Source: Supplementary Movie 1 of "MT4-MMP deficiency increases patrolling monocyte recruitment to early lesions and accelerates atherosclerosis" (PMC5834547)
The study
The authors compare wild-type mice with mice lacking the membrane-anchored protease MT4-MMP, and ask whether this protease affects how monocytes interact with inflamed vessel walls, and whether the integrin αM (Itgam) is involved.

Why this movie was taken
It is the wild-type, control-antibody condition in a set of four (wild type or MT4-MMP-null, each with control IgG or an Itgam-blocking antibody). It is an intravital recording of the cremaster muscle of a living, anaesthetised mouse, made about 4 h after injection of the chemokine CCL2 to inflame the tissue. The mouse first received isotype IgG. Directly labelled antibodies were then injected: CD115 (red, monocytes) and Ly6C (green, though it may look cyan here). Patrolling monocytes are defined as CD115-positive with little or no Ly6C. The paper analysed venules 25-40 µm wide. Single panel; the printed clock runs from 00:00 to 21:39, which fits min:s with one image about every 3 s. Scale bar 100 µm.

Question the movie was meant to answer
How do CD115-labelled cells behave in the vessel of a CCL2-treated wild-type mouse over time?

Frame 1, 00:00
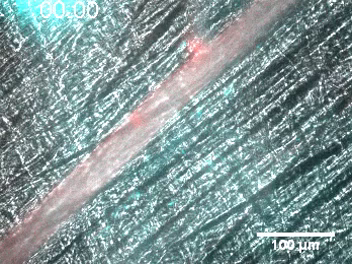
A venule runs between the striated fibres of the cremaster muscle, carrying blood past an endothelium exposed to CCL2 about 4 h earlier. Monocytes can leave the stream here and hold on to the vessel wall through integrins. In other vascular beds, patrolling (Ly6C-low) monocytes crawl slowly along the lumen, surveying the endothelium, whereas classical Ly6C-high monocytes are more readily recruited into inflamed tissue (PMC5742122). αM, the α-chain of Mac-1, pairs with β2 integrin and binds endothelial ligands such as ICAM-1. The study asks whether MT4-MMP affects this contact; here the protease is intact and the isotype IgG should leave αM unblocked, so this is the reference behaviour.

At the start, the venule measures roughly 45 µm across its outline, around the upper end of the size range the paper analysed. CD115 signal is concentrated at two places along the same wall: a compact spot, possibly one monocyte, and a larger patch beside an apparent side branch, perhaps several cells. The compact spot has little evident Ly6C, as expected of a patroller, while the patch has some Ly6C signal next to it. The diffuse lumen signal probably comes from circulating antibody and passing blood cells. Ly6C patches among the muscle fibres could be leukocytes or capillary endothelium, which also expresses Ly6C in several mouse organs (PMC8744623). One frame cannot separate crawling from firm arrest, or luminal from perivascular cells.

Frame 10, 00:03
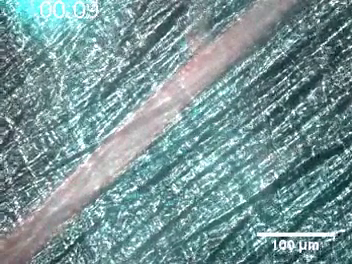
No monocyte behaviour can be assigned to this interval. By the printed clock, which now reads 00:09, the compact CD115 spot loses most of its contrast within the first 3 s, and the patch at the side branch drops to a few weak points and then to almost nothing. Ly6C patches scattered through the muscle lose most of their contrast in the same 3 s. Cells on the venule wall and structures among the fibres would hardly let go together, so a change in focus, illumination or image processing at the start of the recording is the likelier cause, and detachment is not shown.

Patrolling monocytes in other microvessels crawl at roughly 10 µm per minute (PMC5742122), so an adherent one should move only 1–2 µm in this time. Monocytes could therefore still be on the wall, hidden in the diffuse lumen signal. A cell swept away by flow remains possible, but no displaced cell can be followed. The venule keeps its width.

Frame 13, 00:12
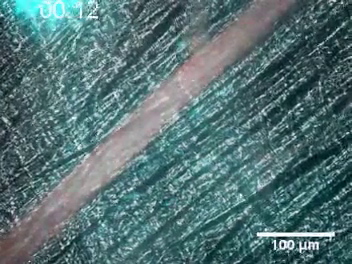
The venule and surrounding muscle show no clear biological change over these 3 s (printed clock 00:09 to 00:12). The vessel keeps its width, the fibres hold their positions without contracting, and no discrete CD115-positive cell can be seen arriving, crawling or leaving. At a typical patrolling speed a monocyte would move only about half a micrometre in this time, so the interval is too short to test for crawling.

The whole field dims by about a quarter in a single step, muscle and venule alike. A fall shared by tissue with no monocytes in view points to illumination or display rather than to cells letting go of the endothelium. It comes after the wall signals had already faded, so it neither explains that loss nor says anything about detachment. Weakly labelled monocytes could remain on the wall, hidden by the diffuse lumen signal.

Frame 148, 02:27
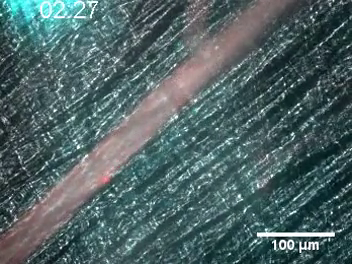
Monocytes are now rolling along the inflamed venule wall. No distinct bright CD115-positive cell appears until 01:57, when one becomes visible near one wall and travels about 220 µm along the vessel, away from the side branch, leaving view after 02:06. That is about 25 µm/s. At 02:24 a second cell, about 10 µm across, becomes visible along the opposite wall, and by 02:27 it has moved about 50 µm in the same direction. The first had already left the field downstream, so these are two cells.

The shared direction gives the likely direction of blood flow, away from the side branch. In comparable cremaster venules the centreline blood velocity is roughly 1.4–2.2 mm/s (PMC4396399), so cells moving at about 1% of that are being held back by short-lived bonds with the endothelium rather than floating free. It is also over a hundred times faster than integrin-dependent crawling. In leukocytes generally such rolling depends largely on selectins, but for non-classical monocytes that has not been worked out (PMC5742122). Neither cell has obvious Ly6C, which fits patrollers, though weak Ly6C would be hard to see here. No lasting adhesion has yet been seen.

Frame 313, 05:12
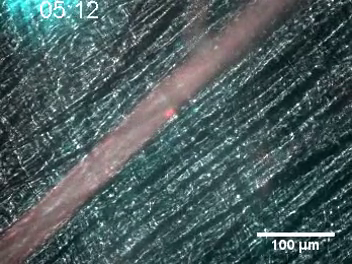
A CD115-positive cell now does what patrollers are known for, holding the inflamed endothelium while crawling. It shows faintly at one wall from about 03:00, is brighter from 03:51, and by 05:12 has moved about 15 µm along that wall, in the direction taken by the rolling cells. Its movement is measured relative to the muscle, so this is not tissue drift. The average from 03:30, about 8–9 µm/min, matches patrolling and is far slower than rolling or free flow. Progress is slow until about 04:18, then a little quicker.

Such crawling requires adhesions to form ahead and release behind. β2 integrins probably contribute: in other vessels LFA-1 is required for patrolling, while the need for αM-containing Mac-1 varies (PMC5742122). This movie alone cannot show which is used. Little Ly6C is evident, supporting a patroller; the path along the wall suggests a luminal cell.

Other cells only roll past. The one seen at 02:27 slows to a few µm/s, speeds up again and leaves view downstream after 02:42. Two more roll the same way between 03:03 and 03:18, one at about 13 µm/s with a pause, the other at about 22 µm/s. Signals on the opposite wall at 03:51 and about 04:12 last only seconds. So one cell adheres and crawls while others roll on over the same endothelium.

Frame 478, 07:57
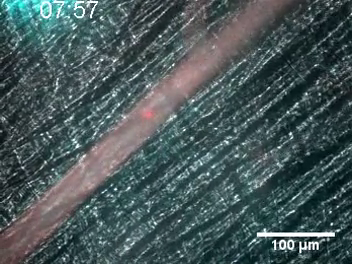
The crawling monocyte keeps its hold on the endothelium and turns partway around the venule. Between 05:12 and 07:57 it leaves the visible wall edge and moves obliquely to near the vessel's midline, about 25 µm in total relative to the muscle, with roughly 16 µm of that across the axis and the rest downstream, in the direction the rolling cells took.

A cell floating at mid-lumen would be swept off within a frame or so, so this one is probably adhering to the near or far curve of the inner wall; a cell crawling on the outside of the venule could look similar. Its average is again about 9 µm/min, varying between roughly 8 and 13, as expected if adhesions form and release unevenly. Ly6C remains inconspicuous.

This contact has now lasted about five minutes, and the oblique path fits a patroller surveying endothelium, which in other microvessels need not follow the flow (PMC5742122). No other lasting contact is evident, and no bright rolling cell passes during these minutes.

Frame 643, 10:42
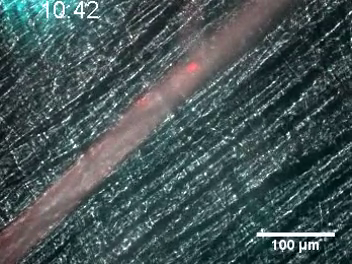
The monocyte crosses the venule and then crawls against the flow. It travels from near the midline to the side wall, about 16 µm across the axis in projection. Along the axis it gains only about 3 µm downstream until about 09:09, then reverses and moves some 10 µm back toward the side branch by 10:42, about 7 µm/min. Since the lumen curves away in depth, its true path is longer than the projection. Upstream movement cannot be passive drag, so the cell is generating traction on the endothelium. Contact has lasted more than seven minutes. The cell looks fainter and less compact at 10:42, perhaps flattened against the wall or leaving focus; exit into tissue is not shown.

A second CD115-positive cell, with little evident Ly6C, is captured from rolling. It enters from upstream and rolls at about 20 µm/s between 10:03 and 10:06, slows to about 6 µm/s, and by 10:09–10:15 is almost stationary by the side branch. It then creeps about 15 µm downstream by 10:42, roughly 35 µm/min, fast for a patroller in a venule yet over thirty times slower than its rolling. Its bonds with the wall have thus changed within seconds, probably as chemokine signals activated its integrins.

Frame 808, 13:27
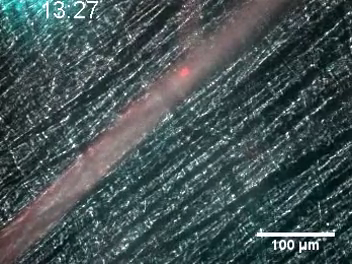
The second monocyte now settles on the endothelium, slowing from crawling to near arrest. It covers about 8 µm downstream by 11:36, near 9 µm/min, then only about 5 µm by 13:27, relative to the muscle. The whole sequence, from rolling through fast creeping to slow crawling, belongs to one cell and fits progressive strengthening of adhesion after capture, or slower release at the rear. It stays compact with little evident Ly6C, as expected of a patroller.

The first monocyte dims and becomes a thin CD115 streak along the side wall, but it keeps crawling. It pauses until about 11:36, turns back downstream and moves about 14 µm by 13:21, roughly 8 µm/min. A flattened cell seen edge-on, or one slightly out of focus, would look like this; no signal moves outward into the muscle, so crossing the wall gains no support.

A weaker CD115 signal flickers at the mouth of the side branch, about 25–30 µm upstream of the second cell, from about 11:40 to 12:27. Another cell rolls downstream between 11:33 and 11:39 at about 17 µm/s, and a further signal at 13:00 is seen only momentarily. Rolling thus continues beside lasting adhesion.

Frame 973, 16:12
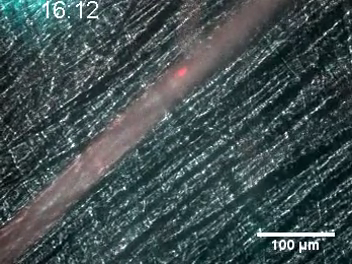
The second monocyte has stopped crawling and now holds firmly to the endothelium. It moves no more than about 1–2 µm in 2 min 45 s, under 1 µm/min, against about 9 µm/min when it was crawling. Its contact has lasted six minutes. Strengthened integrin adhesions, or failure of rear adhesions to release, could explain the stop. Its outline is modestly more elongated at 16:12, which suggests it may still be probing the wall, although this is near the resolution limit. Ly6C remains inconspicuous.

The first monocyte very probably goes on crawling along the side wall. Its weak trace stretches near 13:30 and shifts downstream in uneven steps, about 28 µm by 16:03 or roughly 10 µm/min. It is hard to see for part of the half-minute before 16:03, so identity across that gap is likely rather than certain. Nothing CD115-positive emerges in the adjacent muscle.

A third cell shows how contact can fail. It lingers near the side branch from about 14:48 to 15:33, lets go, passes the arrested monocyte by 15:42, drags along the wall at about 1 µm/s until 15:57, and then rolls away downstream at roughly 7–12 µm/s. Its bonds evidently never matured into firm adhesion, although it travelled past a site where another monocyte was holding fast.

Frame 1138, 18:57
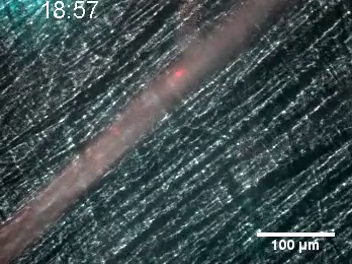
The second monocyte stays anchored to the endothelium, with contact now nearly nine minutes. It moves only about 3–4 µm relative to the muscle over 2 min 45 s, so its adhesions are resisting flow without the cycle of forward attachment and rear release that crawling needs. Its CD115 outline lengthens and shortens modestly, then becomes smaller and dimmer at 18:57; retraction, shape change or slight defocus could explain this.

About 110 µm downstream, the first monocyte very probably becomes clearer again where its wall trace had led. It creeps obliquely inside the venule outline, about 10 µm at 3–4 µm/min, turning from the side wall back toward the midline. It is brightest around 17:20–17:50 and then weakens. If it is the same cell, its hold on the endothelium has lasted about sixteen minutes.

Still further downstream, by the opposite wall, a faint CD115 signal drifts the other way, about 9 µm upstream after 17:00. That would fit a third slow patroller working against the flow, but the signal is close to the background of the lumen. A touch by the side branch at about 18:03 lasts only seconds, so lasting and failed contacts still coexist.

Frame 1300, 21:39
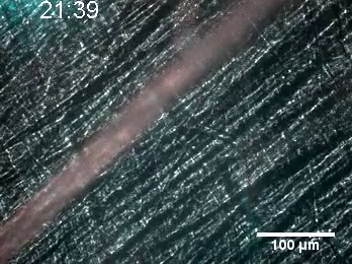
The second monocyte loses its hold and is carried off by the blood. It barely moves until about 20:00, edges forward by 20:15, and by 20:18 has advanced roughly 10 µm. By 20:21 it is about 40 µm further on, and it then rolls the length of the venule, about 285 µm in 18 s or 16 µm/s, leaving view after 20:36. CD115 signal at its old site falls back to the level before it arrived, so this is release rather than a loss of focus. The contact had lasted about ten minutes. Its last adhesions probably failed within seconds, yet it left by rolling, so brief bonds with the wall continued. In plaque-prone arteries too, most patrollers eventually detach, and some alternate between crawling and rolling (PMC5742122).

The weaker cell downstream, very probably the first monocyte, moves from near the side wall to about the midline while dimming, mostly across the axis and with a few micrometres of upstream movement, which fits crawling around the endothelium. Beyond it, the faint opposite-wall signal drifts about 15 µm further upstream. By 21:39 both are only diffuse traces, and focus could account for that.

No cell is seen leaving for the muscle. This reference venule shows rolling, capture, crawling with and against the flow, arrest and release, but cannot by itself reveal the roles of αM or MT4-MMP.

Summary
Monocytes in this CCL2-inflamed venule roll, are captured, crawl, arrest and let go. Rolling cells all travel away from the side branch, the likely direction of flow, at roughly 10–25 µm/s, and some slow to a few µm/s on the way. They pass at 01:57–02:06, 02:24–02:42, 03:03–03:18 (two cells), 11:33–11:39 and 15:36–16:03. The early wall signals (00:00) fade together with Ly6C patches in the muscle, so they are not evidence of detachment. From about 03:00, one CD115-positive monocyte crawls downstream along the wall, turns across the venule, and moves about 10 µm upstream between 09:09 and 10:42, at about 7–10 µm/min. It dims but can very probably be followed creeping along the wall, downstream again, until after 20:00. A second monocyte rolls in at 10:03, is captured by 10:09, crawls, and is almost arrested from about 12:30. At 20:18–20:21, after about ten minutes of contact, it releases and rolls out of view by 20:39. No exit into muscle is seen.

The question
CD115-labelled cells in this wild-type venule show two main behaviours: rolling, which crosses the field in seconds, and lasting adhesion with slow, patrolling-like crawling that can pause. The movie answers the question partly. The interval 03:51–10:42 shows the first crawl, including mid-venule at 07:57. Views from 10:03 to 20:36 show the second cell's capture, crawling, arrest (16:12) and release, and 01:57–02:06 shows plain rolling. Little Ly6C is evident on these cells, which supports a patroller identity; in the companion MT4-MMP-null recording Ly6C-bright cells on the wall are easy to see, though weak Ly6C could still be missed here. Only two adherent cells can be followed well, and one only faintly after about 11:40. The roles of αM and MT4-MMP need the other three movies and counts from many venules.

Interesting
1. The second monocyte passes through the whole adhesion sequence and back: rolling, capture by the side branch, slowing crawl, nearly eight minutes of near-arrest, then release into rolling. I am confident of the sequence and unsure what ended it. Falling integrin affinity, shedding of adhesion molecules or a change in local shear are all possible. An integrin-activation reporter imaged with flow velocity would help to separate them.

2. The first monocyte crosses the venule and crawls upstream, so its own traction or endothelial cues can outweigh flow. I am fairly confident of the direction, because every rolling cell went the other way, but depth is not resolved. Fast three-dimensional imaging with labelled endothelium and tracer beads would establish its path and luminal position.

3. Rolling cells pass in seconds while two cells hold for ten minutes or more, and a third lingers about 45 s before rolling past an arrested cell (14:48–16:03). Firm adhesion may therefore depend on the state of each cell as well as on the site. I am only modestly confident, from so few cells. Contact lifetimes from many venules, with selectin, LFA-1 or αM blockade, would test this.

